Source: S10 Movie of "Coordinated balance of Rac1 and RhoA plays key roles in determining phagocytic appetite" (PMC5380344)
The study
The authors study how phagocytes control their uptake of dying cells, using FRET biosensors for Rac1 and RhoA, mutant GTPases, and a drug, Y27632, that inhibits Rho kinase (ROCK), an effector of RhoA.

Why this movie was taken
It is the drug-treated half of a pair; S9 Movie is the DMSO control. The phagocytes are L/Stab-2 cells (L cells stably expressing stabilin-2, a receptor for phosphatidylserine, PS), pre-treated with Y27632 for 1 h. The targets are damaged red blood cells (RBCs) that expose PS. Single panel, transmitted light, no fluorescent marker; the methods describe phase contrast for live imaging, while the related figure legend says DIC. The authors score an RBC as ingested when it changes from light to dark in phase contrast. One image per min; the printed clock runs from 00:00 to 03:00 (h:min). Drug dose for this movie and scale are not stated.

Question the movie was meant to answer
With Rho kinase inhibited, do the phagocytes take up RBCs, how many, and how long does each take from attachment to ingestion?

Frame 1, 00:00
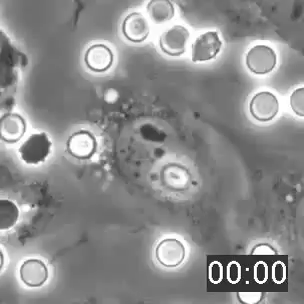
The phagocyte at the centre is an L cell carrying stabilin-2, which lets it grip PS, the "eat me" lipid exposed on damaged RBCs. In other phagocytes, PS recognition leads to Rac1 activation, and Rac1 drives branched actin into a cup that wraps the target. RhoA, through ROCK, raises myosin II contractility and can oppose engulfment. Y27632 has already had an hour to block that arm, so the experiment asks whether uptake proceeds, how often and how fast.

The cell is thinly spread, with a granular perinuclear cytoplasm and a broad, faint margin. Low contractility would favour this shape, but one frame without the control cannot show that the drug caused it. The oval central body is probably the nucleus, and the dark irregular bodies in it are probably nucleoli, although an earlier-ingested RBC remnant is possible for the largest.

One RBC lies over the nuclear region and another sits beside the granular cytoplasm. Both are still light, so by the authors' criterion neither is ingested, and their attachment began before the clock. Other RBCs rest around the cell or on its thin margin, where contact is hard to judge. The dark, spiky RBC to the left still has a bright halo, so its darkness alone probably reflects its damaged state, not uptake.

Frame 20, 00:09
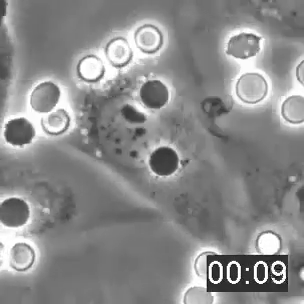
The phagocyte takes up two RBCs with ROCK inhibited, so in this cell uptake does not need full ROCK activity. The RBC over the nuclear region turns uniformly dark by 00:02 and stays so. Its attachment preceded the clock, so its total time is unknown.

The second RBC gives a better timing. It is light and oval at the cell's upper margin at 00:06, dark by 00:08, and round beside the nucleus by 00:09. If firm contact began around 00:05 to 00:06, ingestion took only a few minutes. The oval shape may reflect squeezing by a closing actin cup, and the inward move probably reflects transport of the new phagosome.

A dark, curled fold appears at the margin by 00:09, near a still-light RBC; it is probably an actin-driven ruffle, which would fit active Rac1. The RBC beside the granular cytoplasm also remains light, so contact alone has not guaranteed uptake. Whether ROCK inhibition speeds uptake needs the DMSO control.

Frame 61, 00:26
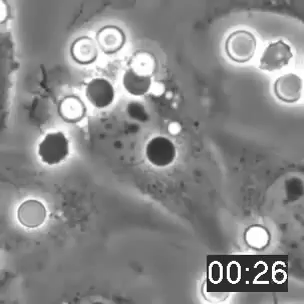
The central phagocyte ingests a third RBC with ROCK inhibited. This RBC stops at the cell's left margin by about 00:03, turns grey and oval there from 00:04, darkens at 00:10 and is round beside the nucleus by 00:12. If it was held from its arrival, attachment to darkening took about seven minutes and inward movement only one or two. The phagocyte then scores no new uptake through 00:26. Light RBCs stay along its edge, and one now overlaps an ingested RBC while still light, so wrapping or closure, rather than contact, probably limits the rate.

Phase-bright vacuoles appear by 00:12 and multiply on the ruffling side by 00:20, while the folds there fade. They are probably macropinosomes, fluid trapped by collapsing ruffles, which would fit continuing Rac1-driven actin activity. New dark folds reach the left margin by 00:26.

In the neighbouring cell, a dark RBC pales from about 00:20 but keeps its outline. It may be losing haemoglobin inside a phagosome, though phagosome swelling, a focus change or an RBC never internalised is possible. Darkness is therefore not permanent.

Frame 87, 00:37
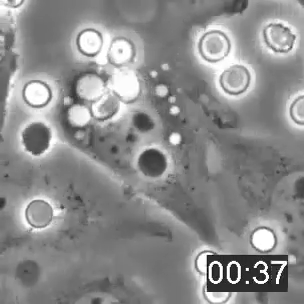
The central phagocyte is drinking fluid and holding light RBCs without closing on them. The dark fold at its left margin curves around a pale, RBC-sized space by 00:27 to 00:28, which becomes a bright vacuole beside the nearest ingested RBC by 00:30; a second forms between 00:33 and 00:35. With no RBC rim or dimple, both are probably macropinosomes closed by actin ruffles within a few minutes, so Rac1-type protrusion probably persists with ROCK inhibited.

The RBC ingested third pales from about 00:30, first along the edge that meets the new vacuole, and is light and wrinkled by 00:37. Pressure, overlap or fluid received from that vacuole could explain this, as could lysis with haemoglobin loss.

The light RBC that overlapped the second ingested one at 00:26 loses its dimple by 00:28, slides over it and covers it as a bright body after 00:33. It is deep in the cluster but has not darkened, so it remains unscored. The first ingested RBC, near the nucleus, stays dark.

No new uptake is clear. The light RBC at the left margin ends up free of the cell, so contact there was reversible. An ingested RBC can look light or be hidden, so counting dark RBCs could underestimate uptake.

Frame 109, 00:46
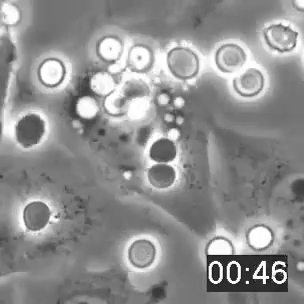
The central phagocyte takes up a fourth RBC with ROCK still inhibited, and this one can be timed. A light RBC at the tapering margin by 00:40 moves toward the nucleus, still light at 00:43, half dark at 00:44 and dark by 00:45 to 00:46, pressed flat against the previously ingested RBC. That gives about five minutes from clear contact, though it may have touched the tail earlier. Movement begins before darkening, so the RBC is probably drawn along the surface, perhaps by actin flow, before the cup closes. The earlier lull was therefore not exhaustion of uptake.

On the opposite margin, an RBC arriving at 00:42 meets dark folds at 00:44 and is grey, ringed by small bright bodies, by 00:46; engulfment is probably under way, but it cannot be scored yet.

In the cluster, a dark patch appears from 00:43 as the bright body over it shifts toward the nucleus. It is probably the hidden second RBC coming back into view, and the bright body is probably the light RBC that had slid over it, still unscored. The neighbour's grey RBC darkens again; if it is the one that paled from 00:20, haemoglobin loss there becomes less likely.

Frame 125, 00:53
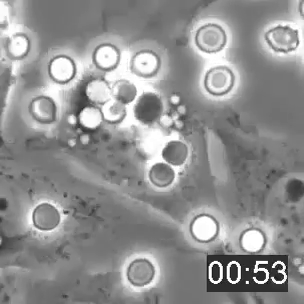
The central phagocyte completes its fifth scored uptake with ROCK inhibited. The RBC at the far margin, grey and ringed by small bright bodies at 00:46, is dark and oval by 00:47, about five minutes after arriving. The optical switch takes about a minute, but inward movement lasts until 00:53, when the RBC sits rounded among the vacuoles. Cup closure is therefore probably quick and phagosome transport slower. The small bright bodies are probably ruffle tips or macropinosomes formed around the cup.

The large bright body, probably the light RBC that had covered the second ingested one, travels on toward the nucleus. Behind it the dark patch emerges by 00:49 as a round grey RBC, so that ingested RBC was only hidden. The stacked pair near the nucleus loses its flattened interface, so that compression was temporary.

The spiky dark RBC outside the left margin is replaced at 00:48 by a grey one nearer the cell, light by 00:49 and changing outline afterwards. If it is the same RBC tumbling, its darkness was never uptake. Two dimpled RBCs touching the cluster stay light, so contact still does not ensure engulfment.

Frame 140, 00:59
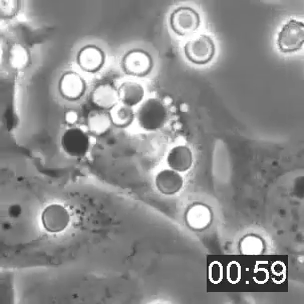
The central phagocyte completes its sixth scored uptake with ROCK inhibited, taking the grey, shape-changing RBC outside its left margin. At 00:53 this RBC is drawn to a point toward the cell, probably by local adhesion or a membrane tether. A dark fold reaches it by 00:55 and lies against it through 00:57, while the RBC shifts along the margin. It darkens at 00:58 and is round and very dark beside the vacuoles by 00:59. That is about four minutes from clear fold contact, with the optical switch again taking only one to two. Small bright bodies line its cell-facing side, as around the fifth RBC, so ruffling and fluid trapping probably accompany cup formation.

The two newest phagosomes are the darkest, which would fit gradual haemoglobin loss in older ones, though focus could contribute. The large bright body near the nucleus, probably the light RBC drawn in over the second ingested one, stays bright through 00:58 and begins to fade at 00:59. This may be the start of its own optical switch, although leaving focus is possible. Neighbouring margins now throw up dark folds too, so ruffling is not confined to this cell. Several touching RBCs remain light.

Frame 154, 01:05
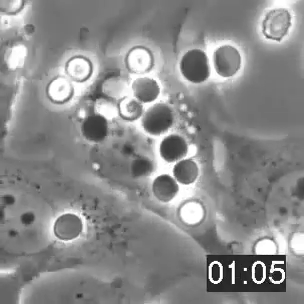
The central phagocyte completes two more uptakes with ROCK inhibited, bringing the count to eight, with a ninth RBC switching. The seventh is the light RBC that slid over an ingested one from about 00:24: where its bright body faded beside the nucleus, a round dark RBC stands at 01:00. The second ingested RBC is visible separately in the cluster, so the new dark body was not simply uncovered. This uptake took about 36 minutes from first overlap, yet the optical switch took only one or two. The RBC was deep over the cell well before it darkened, so closure, not capture or travel, was probably the slow step.

The dimpled pair beyond the vacuole cluster separates, then one RBC is drawn toward the central phagocyte, tilted and oval at 01:02, grey at 01:03 and dark by 01:04, about three minutes from the start of its move. Its partner is still light at 01:04 and mostly grey by 01:05. A dark fold lies behind them, away from the nucleus, so a ruffle may be pushing them inward. The thin sheet there could belong to a neighbour, so which cell eats them is uncertain.

The sixth RBC moves inward by 01:05 and the bright bodies beside it dwindle, consistent with macropinosomes fusing or shrinking.

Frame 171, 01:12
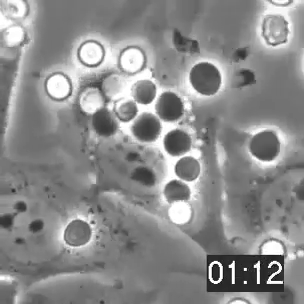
The central phagocyte claims the eighth RBC, which settles my doubt about who ate it: still apart at 01:06, it lies among the other ingested RBCs by 01:07. Transport of this new phagosome is therefore fast and does not need full ROCK activity. The ninth RBC darkens fully by about 01:08 but moves inward slowly and remains apart at 01:12, so its owner is still unclear. Dark folds sweep around it from 01:08 and persist after it darkens, suggesting that ruffling, probably Rac1-driven, outlasts closure.

The neighbour on the far side also feeds. A light RBC travels across it from about 01:06, still light and irregular at 01:10, dark by 01:12. Surface transport probably precedes a quick closure here too, although rolling could contribute to the travel.

The light RBC that has crept along the central cell's tail meets an ingested RBC by 01:08, and the near side of that RBC looks flattened by 01:12. It remains light and unscored, so closure again lags behind contact.

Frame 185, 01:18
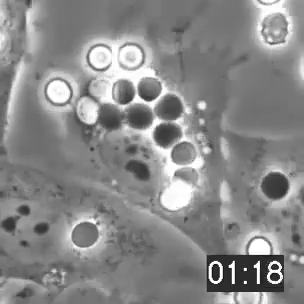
The central phagocyte claims the ninth RBC, bringing its count to nine with ROCK inhibited and settling the ownership I left open. The new phagosome waits apart through 01:13, reaches the cluster at 01:14 and is packed in by 01:15. Inward transport was therefore delayed, then quick, perhaps because the dark folds around it had to retract first: they shrink to thin lines over the same minutes. The incoming phagosome displaces its neighbours and briefly flattens one. The far neighbour's newly ingested RBC also moves inward by 01:13, so transport there does not need full ROCK activity either.

The third RBC, pale and wrinkled since the vacuoles formed beside it, is carried to the cluster's edge and is half dark by 01:15 to 01:18. Much of its paleness was therefore probably optical overlap or fluid around it, rather than lasting haemoglobin loss.

At the tail, the ingested RBC touching the light one becomes patchy from 01:13 to 01:15, then disappears into an enlarged bright mass by 01:17; the next one pales by 01:18. The light RBC sliding over them is the likeliest reading, since an earlier light RBC looked the same over a dark one, although a swelling vacuole is possible. I score no new uptake; several touching RBCs stay light.

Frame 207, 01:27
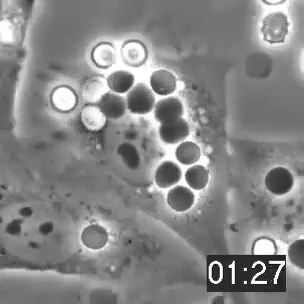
The central phagocyte completes its tenth uptake with ROCK inhibited, at its tail. The bright mass resolves by 01:19 into two pale, overlapping bodies, both half dark at 01:20 and fully dark by 01:22. One is probably the light RBC that had touched an ingested RBC there since about 01:08, giving some 13 minutes from that contact to ingestion; it had been creeping along the tail for about 20 minutes before, so true attachment may be older. The other is probably the ingested RBC that had vanished beneath it. Its paled neighbour darkens again too. This is slower than the four to seven minutes of several earlier uptakes, perhaps because the cup closed slowly against crowded phagosomes.

After 01:22 uptake pauses and the phagosomes repack; two press together from 01:25, though fusion cannot be told from overlap. Three light RBCs around the cluster's opposite end remain unscored. Two smooth pale bodies there are not among them: they are the vacuoles that formed near 00:30 and 00:35, still present almost an hour later. The faint grey discs over neighbouring cells lack halos, and one drifts steadily, so they are probably out-of-focus RBCs rather than uptake.

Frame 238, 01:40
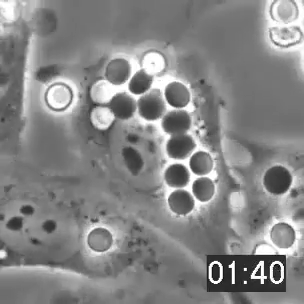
The central phagocyte completes its eleventh uptake with ROCK inhibited, after a pause of more than fifteen minutes. Of the two dimpled RBCs waiting beyond the cluster, one is drawn inward first, reaching an ingested RBC by 01:35 and overlapping it by 01:38, yet it is still light at 01:40. Its partner barely moves, remains light at 01:38, is switching at 01:39 and is uniformly dark by 01:40. Inward travel therefore neither guarantees closure nor is needed before it. Both RBCs can be followed back along the cell's edge to the first ten minutes, so about an hour and a half of loose contact preceded a switch of one or two minutes. Committing to closure, perhaps when enough receptors grip PS, is probably the slow step. The phagosome under the light RBC tilts, perhaps pushed by the arrivals.

The pressed pair of ingested RBCs separates into two distinct bodies by 01:40, which argues against the fusion I left open. The two pale bodies on the nuclear side of the cluster are the old fluid vacuoles, persisting without darkening. Smooth pale bodies also appear along the border with the far neighbour by 01:38; they may be vacuoles or thin membrane protrusions.

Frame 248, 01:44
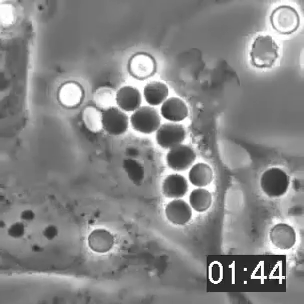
The central phagocyte moves its newest meal inward with ROCK inhibited, but completes no new uptake. The eleventh RBC, still outside the cluster at 01:40, joins it between 01:41 and 01:43, so transport follows darkening within a few minutes. The neighbouring phagosomes repack around it, and the one under the light RBC looks indented at 01:41, then rounds up by 01:44 as the two separate. Part of that indentation may have been optical overlap. The light RBC ends nearer the edge, so its early inward travel did not commit it to engulfment.

The two old vacuoles beside the nucleus remain pale; one becomes oval, probably pressed by the adjoining phagosome, as a soft, fluid-filled compartment would be. Dark folds appear at the far margin by 01:42 and spread by 01:44, so actin ruffling resumes with no target clearly held there.

The cluster holds eleven dark RBCs, matching the eleven uptakes scored. None has been expelled or lost to view, so phagosomes are retained for well over an hour and a half. The RBC that turns dark and spiky away from the cell is not scored as uptake.

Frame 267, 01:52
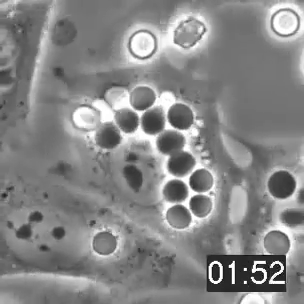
The central phagocyte returns to drinking rather than eating: with ROCK inhibited, its ruffles close into probable macropinosomes, but the cluster stays at eleven dark RBCs. The dark folds at the far margin peak around 01:45 and give way to bright, elongated bodies by 01:48. These are round by 01:49, and the largest sits between phagosomes by 01:52. Closure and inward movement thus take only minutes, and the folds I saw without a target were probably trapping fluid. Fewer small bodies remain afterward, so some may have fused, shrunk or left focus.

On the nuclear side, the light RBC that has stayed near the left margin since the start moves in between 01:46 and 01:48, overlaps one of the two old vacuoles and tilts by 01:52. It is still light, so it may be entering a cup but cannot be scored. The vacuole is squeezed into a wedge between it and the adjoining phagosome, which itself looks flattened at 01:49 and wedge-shaped at 01:50, then rounds up by 01:52. That phagosome was probably pressed or partly covered rather than lysing. The light RBC beyond the cluster ends farther away, confirming that its approach was reversible.

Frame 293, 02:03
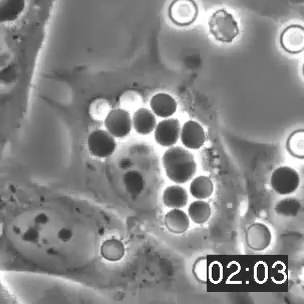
The central phagocyte completes its twelfth uptake with ROCK inhibited, making twelve dark RBCs. The light RBC that reached the old vacuoles at 01:46 to 01:48 turns grey at 01:53 and dark by 01:54 to 01:55, and settles among the phagosomes. Firm contact to darkening took roughly five to eight minutes, although this RBC had stayed near the left margin since the start of the movie. Long loose contact followed by quick closure suggests that local cup geometry or PS engagement, rather than waiting time, sets the moment of uptake. Freed from its pressure, the two vacuoles round up again and stay pale.

Two phagosomes beside the nucleus press together by 01:59 and share one round outline, with a faint line between them, through 02:03. They may have fused into one compartment holding both RBCs, though tight packing is possible, since an earlier pair separated.

The bright body among the phagosomes shrinks, consistent with a macropinosome losing fluid. An older phagosome at the outer edge greys around 01:53 and is dark again by 02:00, so passing greyness need not mean haemoglobin loss.

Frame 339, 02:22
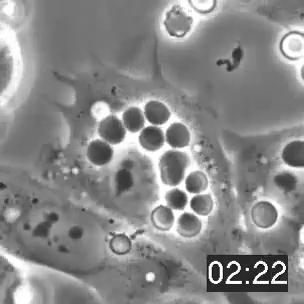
The central phagocyte completes its thirteenth uptake with ROCK inhibited, and the cluster holds thirteen dark RBCs. A light RBC reaches its tail at about 02:05, is still light at 02:11, grey by 02:12, and dark among the phagosomes by 02:13 to 02:15. Capture, closure and transport thus take about ten minutes even in a crowded cell. Of the two old vacuoles, one shrinks through 02:05 and is gone by 02:06 without adding a dark body; it probably emptied, fused or slipped under a phagosome. The other stays pale and gradually smaller, as expected of a fluid compartment, about an hour and a half after it formed.

The pressed pair keeps one outline while paling, and its dividing line, sharp until 02:18, is lost by 02:22. This favours phagosome fusion, though a tilt could hide the line. Several tail phagosomes also pale, one to a thin dark rim, while an adjoining one stays dark and shrinks. Degradation or haemoglobin loss is probably proceeding at different rates, though focus could contribute.

A dark fold near the left margin at 02:18 gives way to small bright bodies by 02:22, again probably macropinosomes.

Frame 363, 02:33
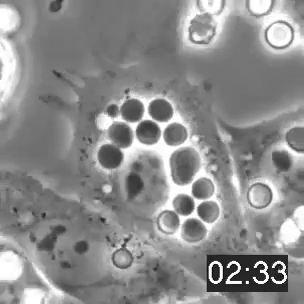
The central phagocyte processes its load and takes in fluid but scores no new full-sized RBC, so the cluster stays at thirteen with ROCK inhibited. By 02:25 a bright vacuole beside the nucleus has enlarged next to a dark fold. It then shrinks steadily to a small bead by 02:33, as expected of a macropinosome that loses fluid or membrane within minutes.

The pressed pair keeps one outline, but inner contours show again by 02:31, so the dividing line I thought lost at 02:22 probably only faded. A shared phagosome holding two intact RBCs fits, as does overlap. Another phagosome develops a paler inner disc, perhaps its RBC separating from the membrane. The tail phagosome I called shrinking pales without shrinking further, so paling is not confined to its neighbours.

A small dark body, about half RBC width, is distinct beside the bright body from 02:30. It may be an RBC fragment or something newly uncovered, so I leave it uncounted. The curled dark debris drifts past the margin without capture.

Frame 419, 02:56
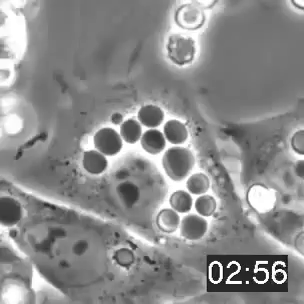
The central phagocyte digests and repacks its load without taking in another RBC, so the cluster stays at thirteen with ROCK inhibited. No clearly light RBC touches it now, so this lull since about 02:15 probably reflects few captured targets, though saturation is possible. Faint folds persist at its margin, so ruffling continues.

The shared outline beside the nucleus shortens and rounds, and its inner contours smooth out by 02:48. This favours a single fused phagosome whose contents are losing their separate shapes, although overlap is not excluded. Tail phagosomes keep paling, including one that was still dark at 02:33, while the outermost stays dark; haemoglobin loss at different rates fits. The paler disc in another phagosome fills in by 02:44, so my suggestion that its RBC was separating from the membrane is weakened.

Phagosomes slide into an arch around the nucleus, mostly between 02:44 and 02:48. The one beside the bright vacuole looks larger as that vacuole shrinks; fluid transfer is possible. The small bright bead disappears by 02:48, consistent with macropinosome turnover.

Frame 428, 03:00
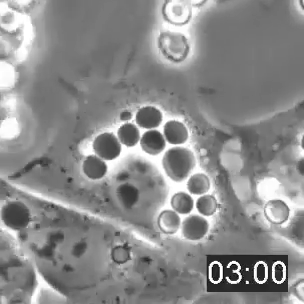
The central phagocyte ends the movie packed and idle, with no new uptake between 02:56 and 03:00. It shows twelve full-sized phagosomes, or thirteen RBCs if the large smooth one beside the nucleus holds the fused pair. That body keeps one outline with no dividing line, which still favours fusion. The pale tail phagosomes stay pale beside their dark neighbour, so their contents are stable over these minutes. Small shifts continue at the other end, where phagosomes edge along the nucleus and the small dark body slides around them, so slow organelle movement persists.

Over the far neighbour, a light RBC emerges from beside a bright body by 02:59 and lies clear of it by 03:00. They were probably overlapping, and it remains unscored.

With ROCK inhibited, this cell completed thirteen uptakes, all by about 02:15, and the thirteen RBCs inferred in the cluster match them. Newly arriving RBCs mostly took three to ten minutes, but others stayed light on or beside the cell for half an hour or longer before a switch of one or two minutes. Efficient engulfment therefore does not need full ROCK activity, but whether inhibition enhances it requires the DMSO control and more cells.

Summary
The central L/Stab-2 cell probably grips PS on damaged RBCs through stabilin-2, wraps them in actin cups and gathers the phagosomes around its nucleus. It works with Rho kinase inhibited, so these steps do not need full ROCK activity. Two RBCs darkened by 00:08, a third by 00:11, a seventh at 01:00 and a ninth by about 01:08. Later uptakes came singly at about 01:22, 01:40, 01:54 and 02:13, and none followed.

Contact was often reversible or prolonged, while darkening usually took one or two minutes; commitment to closure is therefore probably the slow step. Inward movement sometimes preceded darkening and sometimes followed it. Between meals, dark folds gave way to bright vacuoles, probably macropinosomes made by ruffles. Most shrank within minutes, but two RBC-sized ones formed near 00:30 and 00:35 and lasted about an hour and a half or more. Rac1 could drive both ruffles and cups, but no marker reports its activity here. By 03:00 the phagosomes formed an arch around the nucleus, and several at the tail had paled, perhaps by losing haemoglobin.

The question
The movie answers partly. With Rho kinase inhibited, this phagocyte clearly takes up RBCs: I scored thirteen uptakes, and the last frame shows twelve outlines, or thirteen RBCs if the large one holds two. The 01:18, 02:03 and 03:00 frames show it filling.

Timing falls into two groups. Newly arriving RBCs took roughly three to ten minutes from clear contact, or from the start of inward movement, to darkening (00:03–00:10, 00:40–00:45, 00:42–00:47, 00:55–00:59, 02:05–02:13). Others lingered: one took about 36 minutes from overlapping the cluster (00:24–01:00), one at least 13 (01:08–01:22), and two that darkened at 01:40 and 01:54 had stayed beside the cell almost from the start. Loose contact is not proven attachment, so the longest waits are uncertain.

In the DMSO control movie, the central cell took up five RBCs over the same 3 h, with waits from about eight to about thirty minutes for those I could follow. Thirteen against five suggests that inhibition increases uptake, and other work agrees in part: in retinal pigment epithelium, raising RhoA activity blocks phagocytic cups and inhibiting ROCK restores them where the receptor MerTK is missing (PMC8394172). However, one cell per condition, with different RBC crowding, cannot establish a difference in number or speed.

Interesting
1. Phagosomes may fuse. Two RBCs shared one outline by 02:03, and it was rounded and undivided by 03:00. Phagosomes could be merging as they mature. I am moderately sure, since overlap could mimic this; a membrane marker with z-stacks, or dextran mixing, would test it.

2. Engulfment and fluid uptake may share machinery. Folds and bright bodies surrounded several RBCs as they darkened, and similar vacuoles formed without a target. I am fairly sure of the ruffling, less sure of the macropinosomes and of any causal link. Fluorescent dextran, an actin reporter and Rac1 inhibition, with and without Y27632, would test it.

3. Some RBCs wait far longer than others on the same cell, then close just as fast. Differences in PS exposure, receptor clustering or the chance passage of a ruffle could decide when a cup commits. I am confident of the uneven waits, less so of firm attachment throughout. Annexin V on the RBCs with an actin or Rac1 reporter would test it.

